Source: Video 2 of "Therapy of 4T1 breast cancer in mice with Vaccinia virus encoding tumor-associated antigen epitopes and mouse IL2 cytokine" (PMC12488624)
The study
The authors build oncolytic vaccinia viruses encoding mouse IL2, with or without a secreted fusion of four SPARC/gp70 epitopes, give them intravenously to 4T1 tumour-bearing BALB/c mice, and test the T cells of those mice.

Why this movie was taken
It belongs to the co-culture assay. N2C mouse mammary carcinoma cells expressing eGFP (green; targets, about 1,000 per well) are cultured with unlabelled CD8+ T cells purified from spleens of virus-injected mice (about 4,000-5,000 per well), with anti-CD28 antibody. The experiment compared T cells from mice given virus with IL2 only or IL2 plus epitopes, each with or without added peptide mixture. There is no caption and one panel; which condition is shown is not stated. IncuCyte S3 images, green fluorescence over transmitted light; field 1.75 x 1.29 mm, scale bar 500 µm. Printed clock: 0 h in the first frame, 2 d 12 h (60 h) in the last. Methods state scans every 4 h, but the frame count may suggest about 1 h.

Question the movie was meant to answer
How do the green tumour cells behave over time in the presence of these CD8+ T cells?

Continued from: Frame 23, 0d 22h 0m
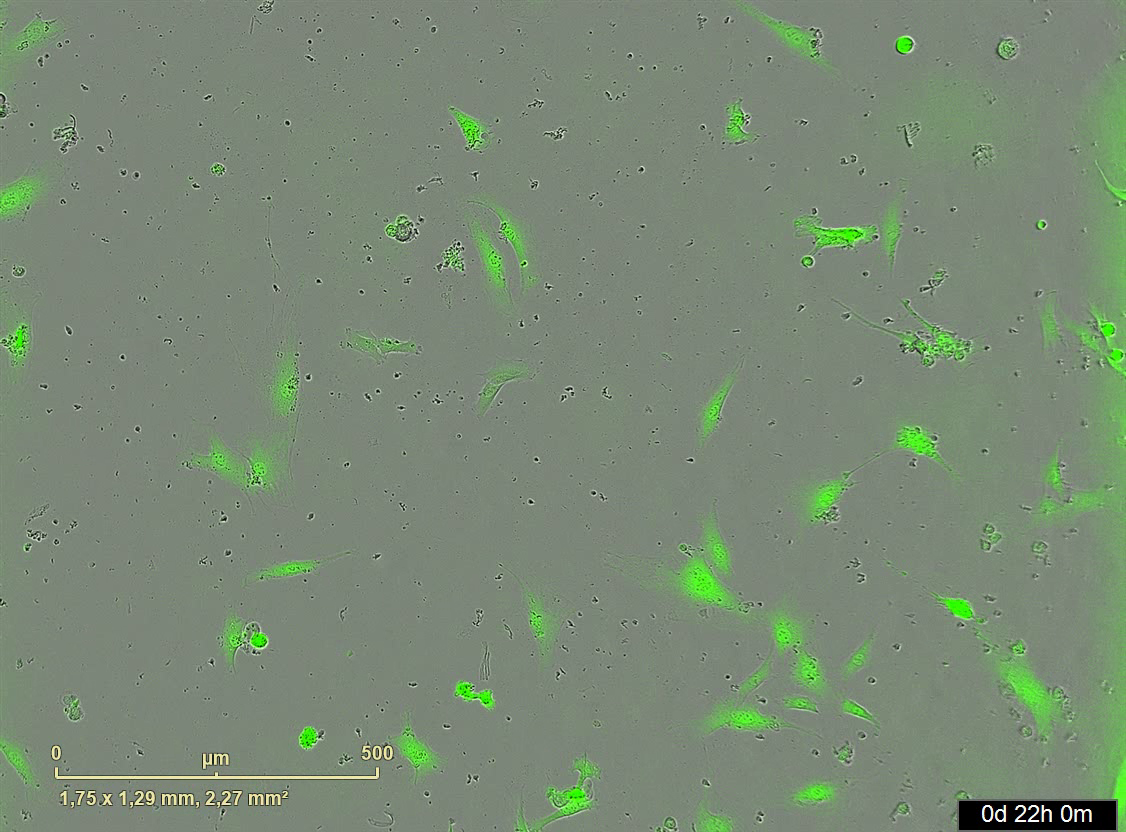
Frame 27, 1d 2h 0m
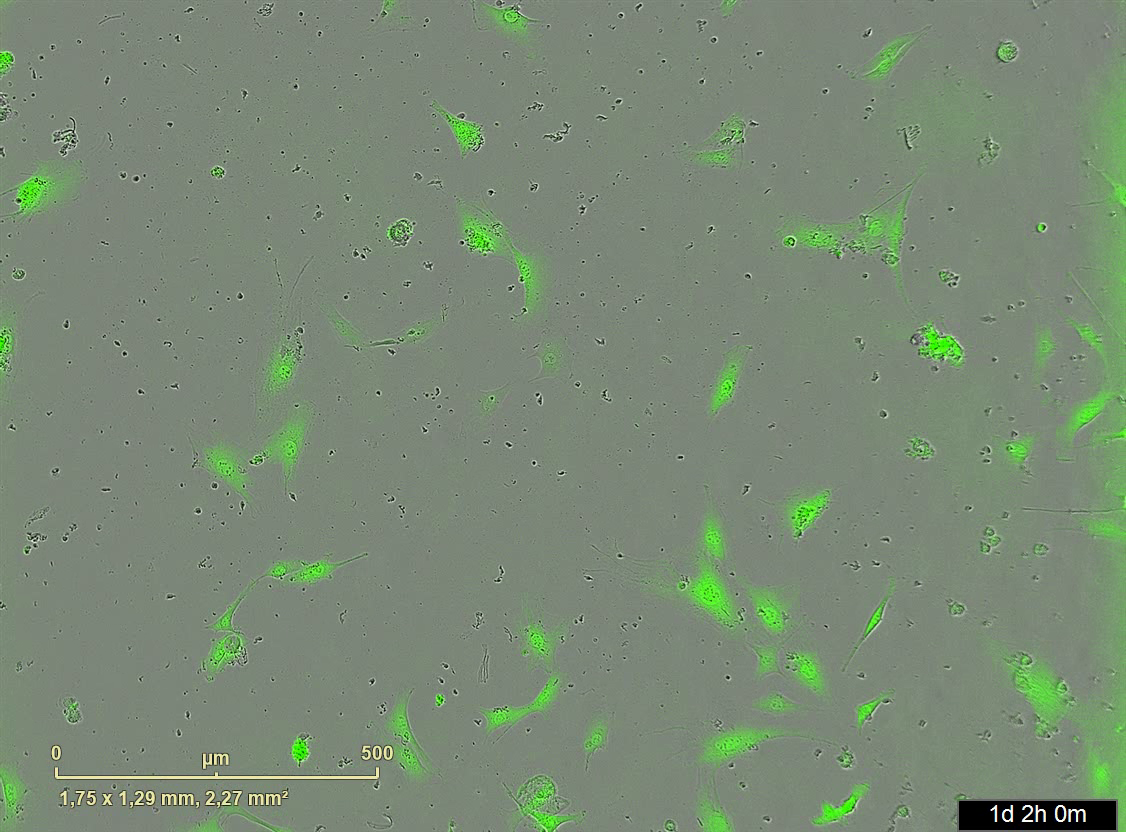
Death and division still run side by side, and this interval settles several open fates. The cell that condensed beside the lower-right cluster is a sphere at 23 h and an eGFP-poor ghost by 24 h, so its beaded processes were an early sign of death. Just above, a clump-bearing target rounds by 23 h, stays bright at 24 h and empties by 25 h: collapse precedes leakage, as in apoptosis. Its clump-bearing neighbour stays attached and bright, so contact still does not predict death. Farther up the right side, a clump-covered target becomes compact and lobed by 26 h but keeps its eGFP.

The lower-middle doublet flattens into two elongated, joined cells, confirming division. Left of centre, the two dim sister pairs thin their connecting processes and crawl apart, completing the divisions of 20-22 h. An upper-right sphere and a contracted right-hand cell both re-spread, so rounding remains reversible. CD8+ T cells may drive the losses, but growth in the survivors is not arrested.

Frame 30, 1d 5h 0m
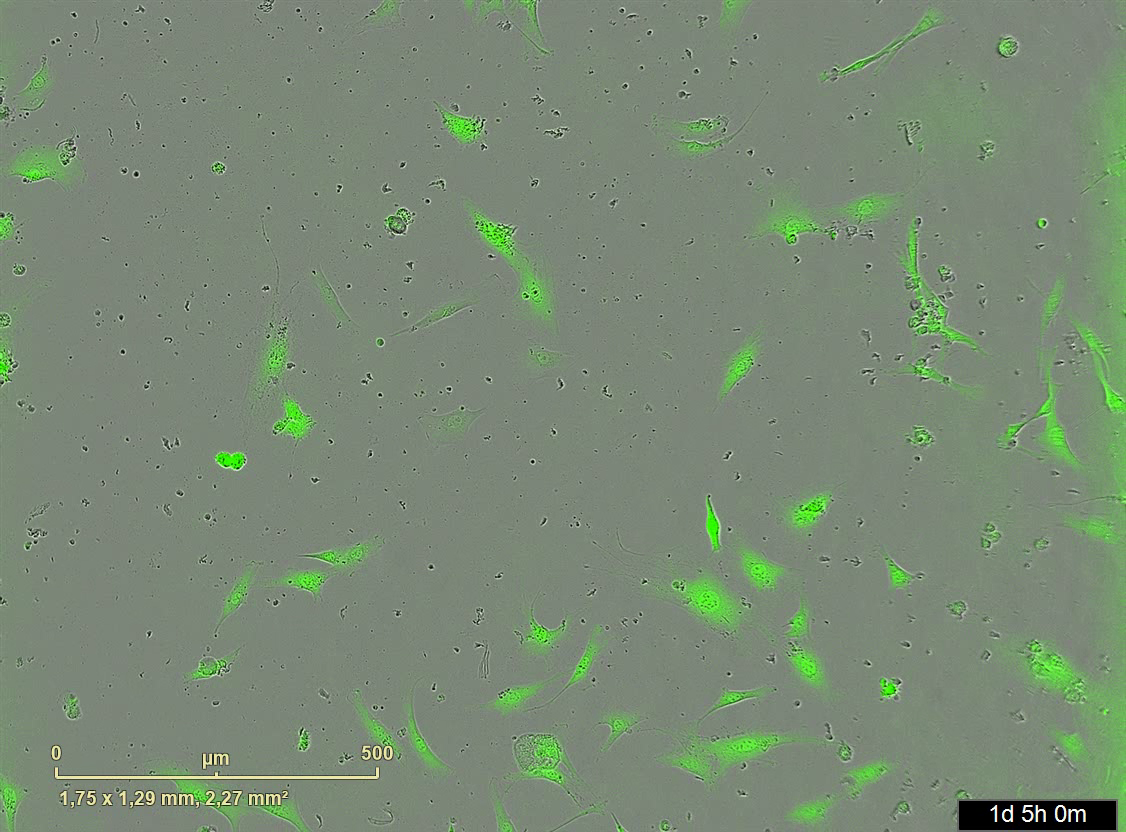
Division now outweighs visible death among the N2C cells: several roundings end in daughters, and only one sizeable body, the bright lower-left sphere, clearly loses its eGFP, by 27 h. Counted eGFP bodies rise from about 45 through the first day to about 57. The clump-covered, lobed right-hand target re-spreads by 27 h and becomes at least two elongated cells, so its compaction was probably mitotic rather than an attack, even with the clump still attached. A bright lobed cell at the bottom edge separates into two by 27 h, and the lower-middle sisters lose their bridge and crawl apart.

Near the right edge, a cell is a sphere at 28 h and stretched out by 29 h, with small unlabelled bodies touching it in both frames. Division or contraction could explain its shape, but this is a plausible T-cell contact. The left-of-centre neighbours round in turn; one is now a tight doublet, probably in cytokinesis.

A lower-right spindle has collapsed into a small, bright, lobed body, possibly apoptotic, with its eGFP still retained. Any CD8+ T-cell pressure is therefore not containing the survivors.

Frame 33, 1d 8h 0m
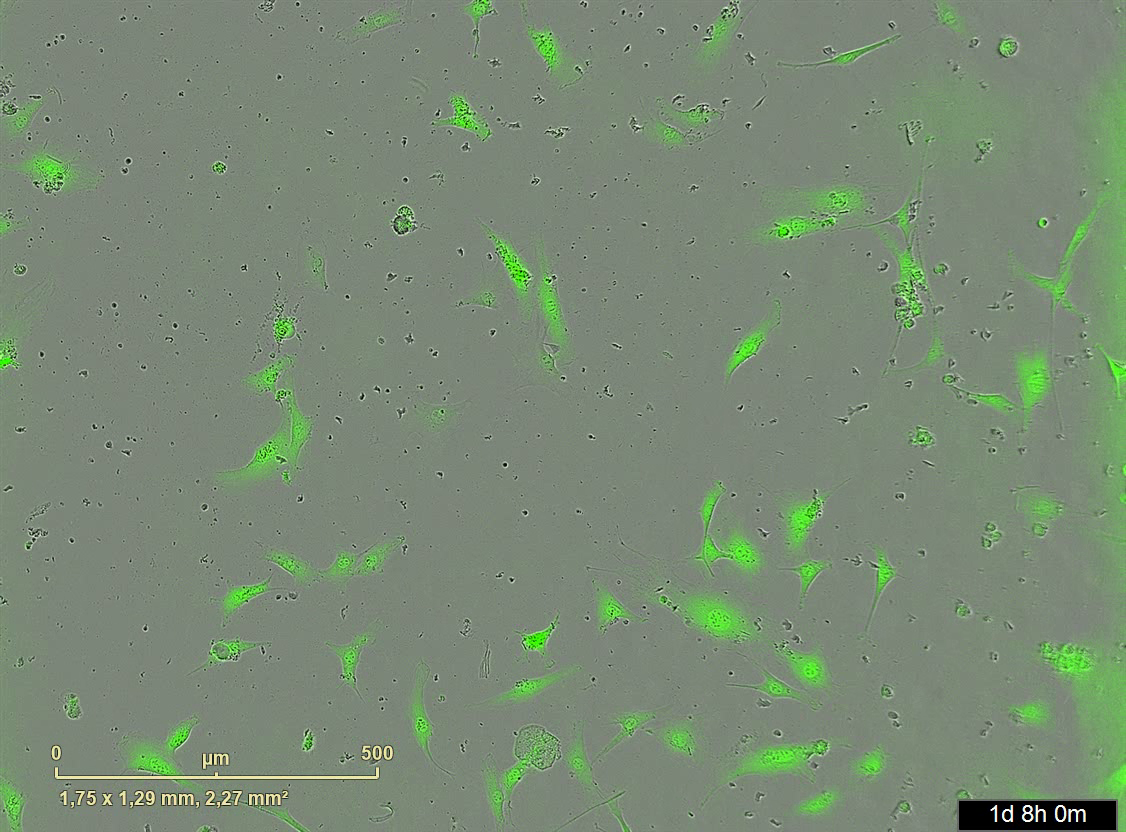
The N2C population stays in the mixed state, with new deaths beside new divisions. The small lobed body left from the lower-right spindle is an eGFP-poor ghost by 30 h, settling its fate as death. On the right, the slender cell that rounded at 28 h and was touched by unlabelled bodies retracts to a bright knot at 30 h and empties by 31 h, while the large neighbour beside it stays spread. Contact followed by collapse and leakage makes this a good candidate for a T-cell kill confined to one target, but spontaneous death fits too. The long dim cell left of centre contracts by 30 h, leaving beaded process remnants, then shrinks and dims without fully emptying, probably early apoptosis.

Division continues in the lower-right cluster: a bright spindle becomes lobed at 30 h and resolves into two elongated, touching cells, probably daughters. An upper-middle sphere and a right-edge cell round and re-spread. The tight left-hand doublet also flattens, but two daughters cannot be clearly resolved, so my reading of cytokinesis remains unproven.

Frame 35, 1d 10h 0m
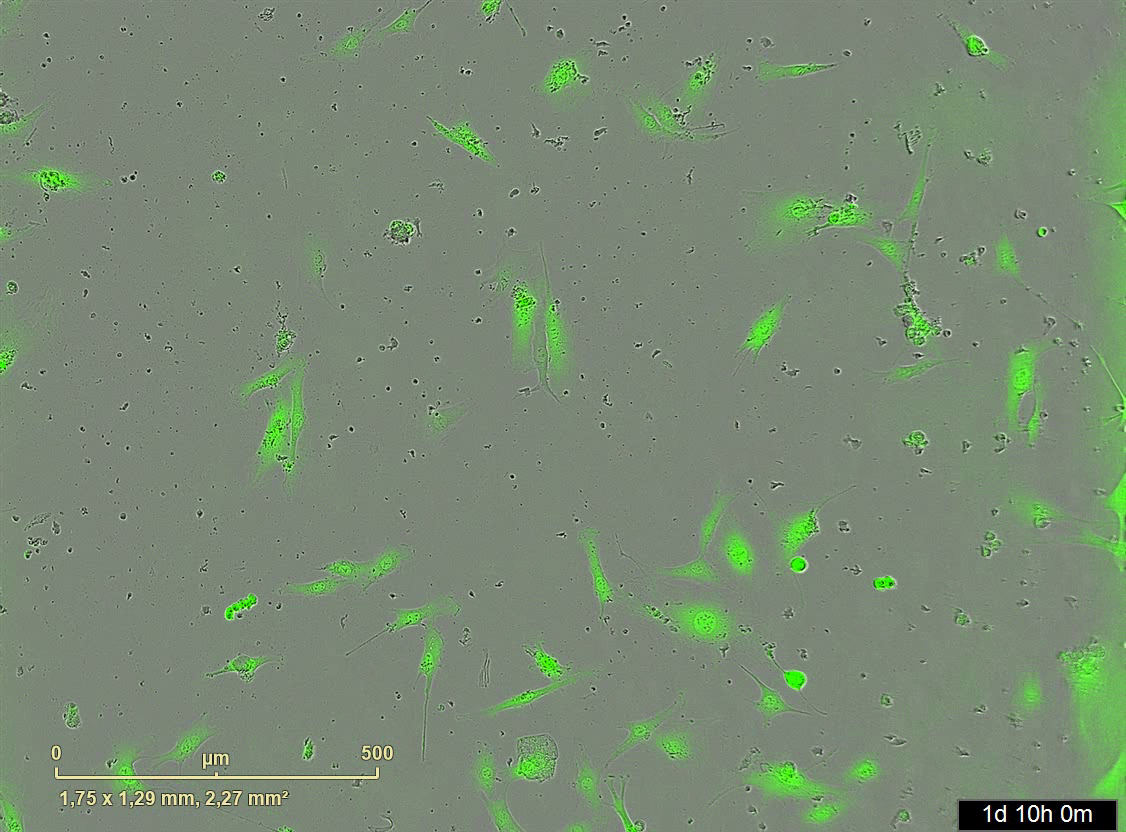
Several N2C cells contract almost together, most of them between 33 and 34 h, and their fates are undecided. In the lower-right cluster, two spread cells become bright spheres within that hour, one still tethered by a thin retraction fibre, and a stellate neighbour collapses into a compact two-lobed body. On the left, a spindle cell shortens by 33 h and becomes a bright, several-lobed body by 34 h. All keep their eGFP, so their membranes are probably intact. Mitotic rounding would explain the speed and the double lobe, while the multi-lobed body looks more like apoptotic blebbing. Close timing could reflect sisters cycling together or a local CD8+ T-cell attack; no attacker can be identified.

The collapsed cell left of centre fades at 33 h and is a granular ghost by 34 h, confirming the death suspected earlier. By contrast, a bright lower-middle cell compacts at 33 h and then re-spreads, so contraction there was reversible. Many neighbours remain spread, so any killing is still incomplete.

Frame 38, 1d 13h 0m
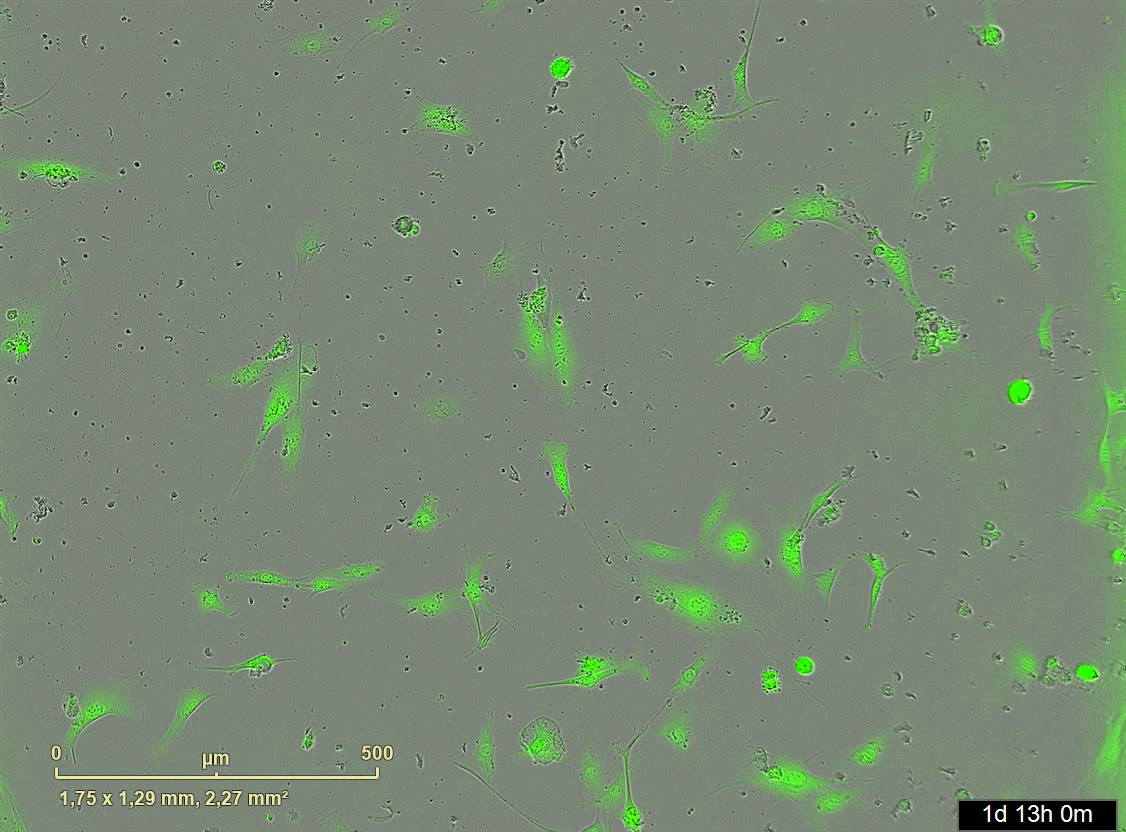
Four of the contractions I left open at 34 h resolve as survival, so division explains much of that near-synchronous rounding. The left multi-lobed body re-spreads by 35 h into what look like two elongated daughters that then separate, so my apoptotic-blebbing reading was wrong. The two-lobed body in the lower-right cluster becomes two joined, elongated cells, and the untethered sphere is a pair by 35 h and two separate cells by 37 h. A right-hand spindle rounds at 35 h and is two bridged cells by 37 h, probably late cytokinesis; a bright pair at the right edge also spreads.

Death continues beside this. The tethered sphere stays round and bright for three hours, and its stellate neighbour shrinks at 36 h into a beaded, apoptotic-looking body, still holding eGFP. A large cell near the right edge collapses at 35 h, then leaves a small bright remnant beside granular material, probably fragmentation. New spheres in the upper middle and on the right remain undecided.

The unlabelled population has changed too: larger, irregular bodies that shift between scans number about fifty per frame, against about fourteen in the first six hours. They are probably activated, crawling CD8+ T cells, though none can be tied to a kill here.

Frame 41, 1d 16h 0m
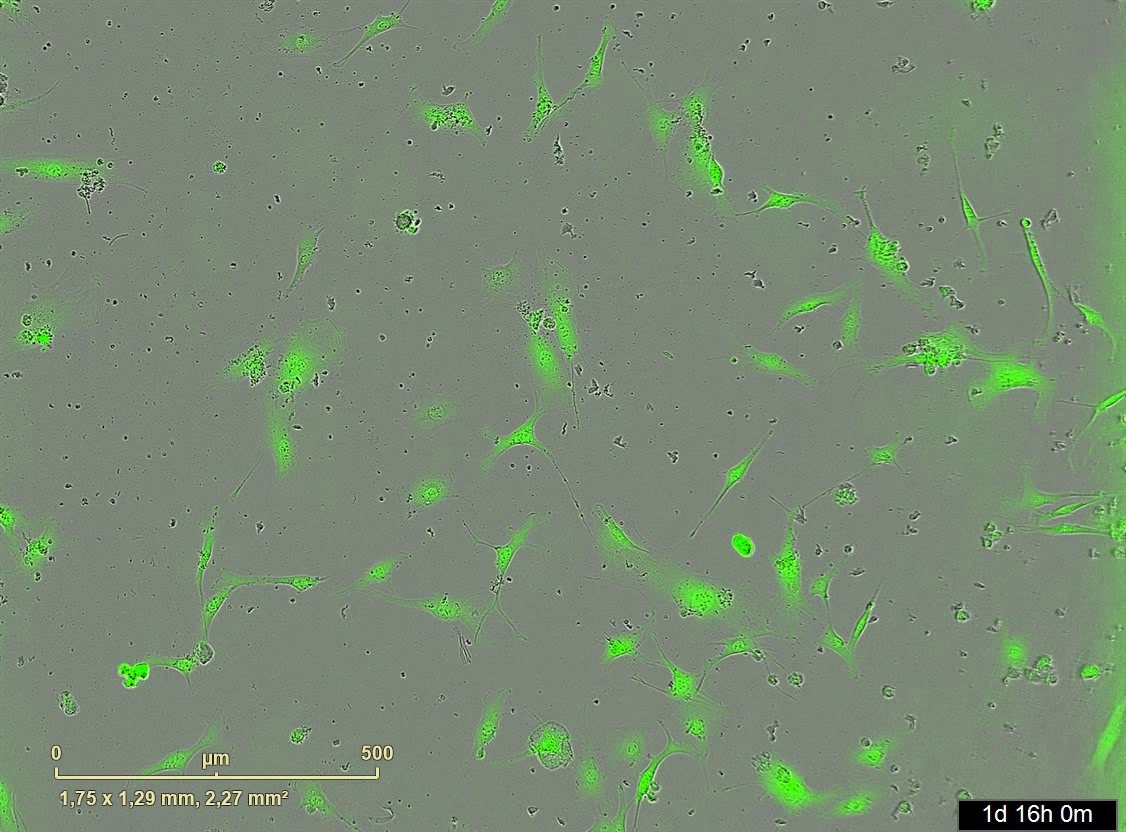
The N2C cells settle most of the open roundings in favour of survival, and visible death is limited. The upper-middle sphere becomes an elongated doublet by 38 h and two spindle daughters by 39 h. The bridged right-hand sisters separate, completing cytokinesis. The right-hand sphere also flattens, but into one broad bright cell, so reversible contraction or failed division fits better than a completed one.

Beside the lower-right cluster, the formerly tethered sphere empties between 37 and 38 h, while its beaded neighbour breaks into small bright remnants; both are granular ghosts by 40 h. That supports the apoptotic reading without identifying a killer.

Clump-bearing targets mostly persist: a left-edge cell and its clump come apart with eGFP retained, and a lower-right cell crawls off its clump. Such clumps are therefore poor markers of CD8+ T-cell killing.

A lower-left spread cell collapses into a bright multi-lobed body, and the domed lower-right cell tightens into an ovoid. Either could be mitotic or dying, since lobing alone has misled me before.

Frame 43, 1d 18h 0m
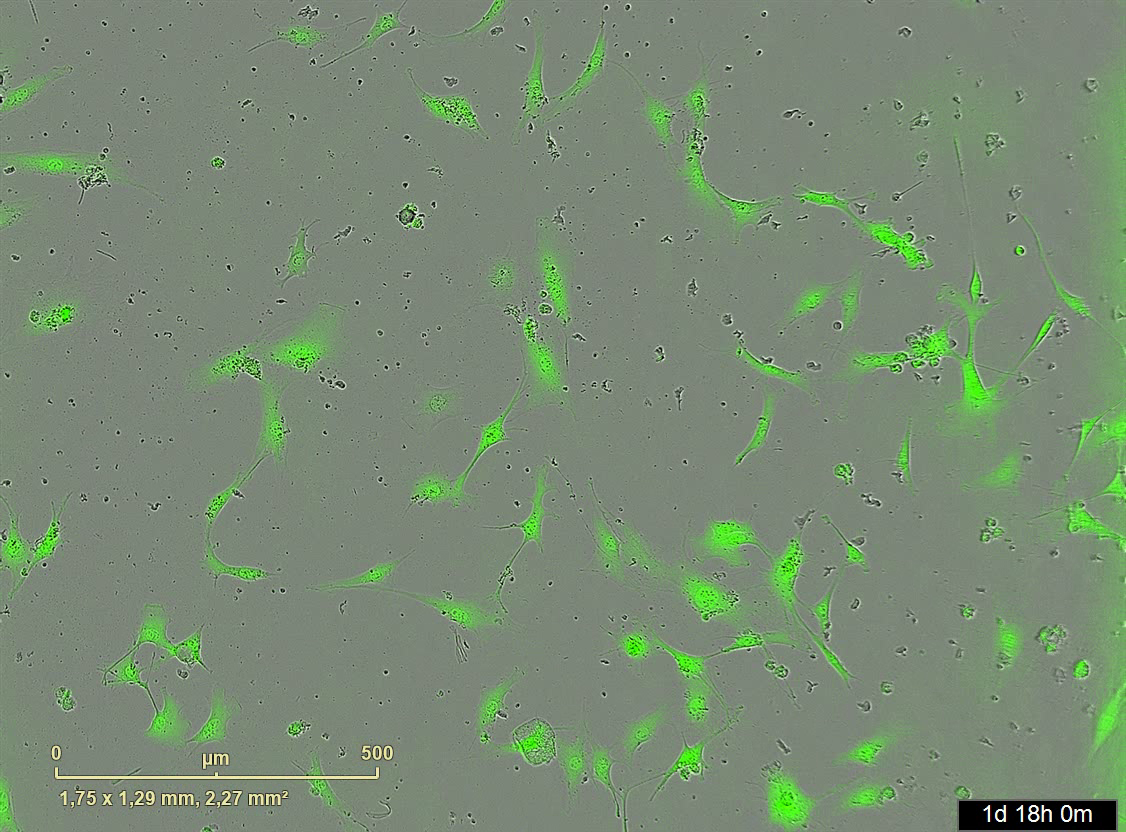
The N2C cells are mainly dividing, re-spreading and crawling, with no clear new loss of eGFP, so any CD8+ T-cell pressure is sublethal, local or absent here. The three-lobed lower-left body flattens within an hour and by 42 h has apparently given rise to three spread cells, although crowding neighbours make the parentage uncertain. Its lobes were therefore probably mitotic; a tripolar division, known in carcinoma lines, is the likeliest reading. The lower-right ovoid also re-spreads by 41 h, as two overlapping lobes with a line between them, so it is probably late in division with its daughters still pressed together.

In the upper right, a clump-bearing target rounds into a bright body at 41 h and is elongated again at 42 h, perhaps as two joined daughters, with the clump still attached. Another heavily clump-covered target on the right keeps its eGFP, again separating contact from lysis. A lower-middle cell has become compact and round, its fate open.

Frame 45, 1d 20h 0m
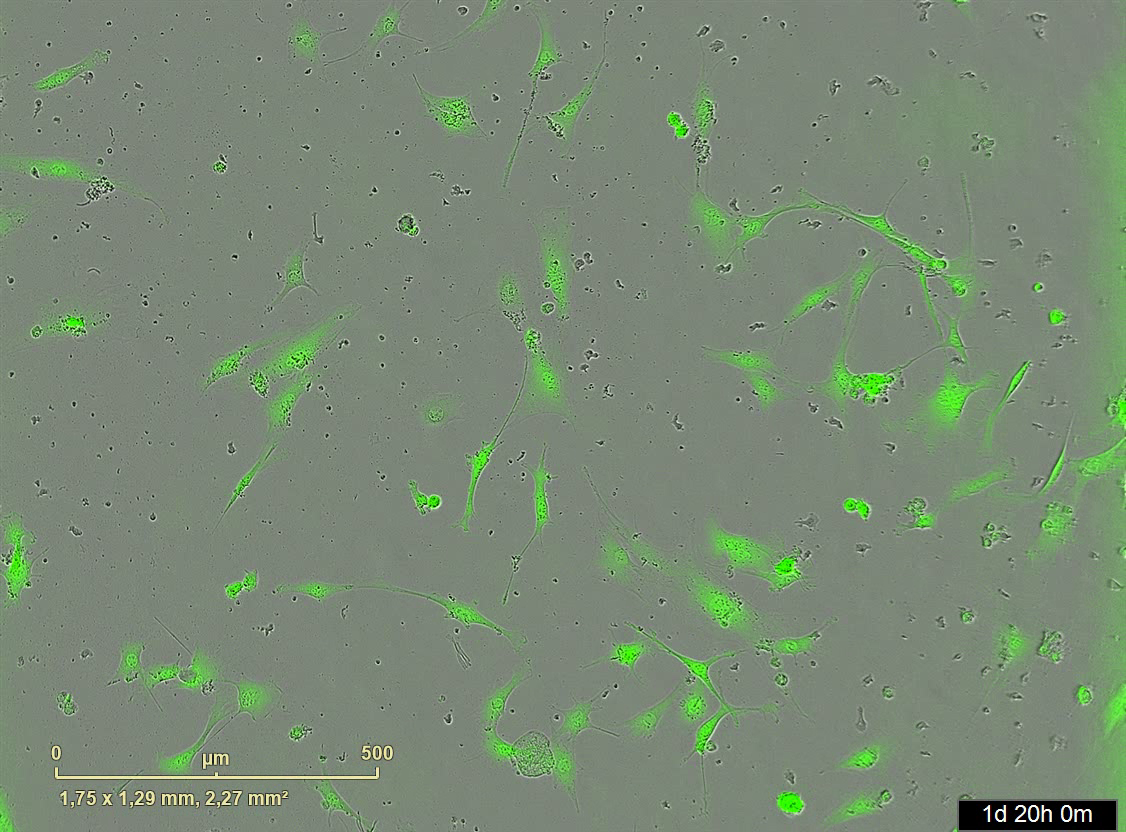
Many N2C cells contract in these two hours, but their membranes mostly hold: I see no clear new loss of eGFP. In the upper right, a slender cell with a long process collapses into a bright knot by 43 h and is a small isolated body at 44 h, more like early apoptosis than mitosis. Beside the lower-right cluster, a small spindle draws in by 43 h and a small blebbing bright body appears nearby. An irregular unlabelled body, probably a T cell, touches each of them. At 44 h a round and a pointed bright body lie in contact close by, either these two brought together or a pair of daughters. On the left, two cells become spheres by 43 h, then paired, unequal-looking bodies at 44 h; division or fragmentation is possible.

The heavily clump-covered right-hand target forms two bright lobes within its clump, then becomes irregular while still bright, so its fate is open. An upper-middle doublet and a bottom-edge sphere are also undecided.

Survival is visible too: the compact lower-middle cell re-spreads, and the clump-bearing upper-right target gives way to slender, elongated cells, supporting division. CD8+ T-cell attack could add to the contractions, but contact alone does not prove it.

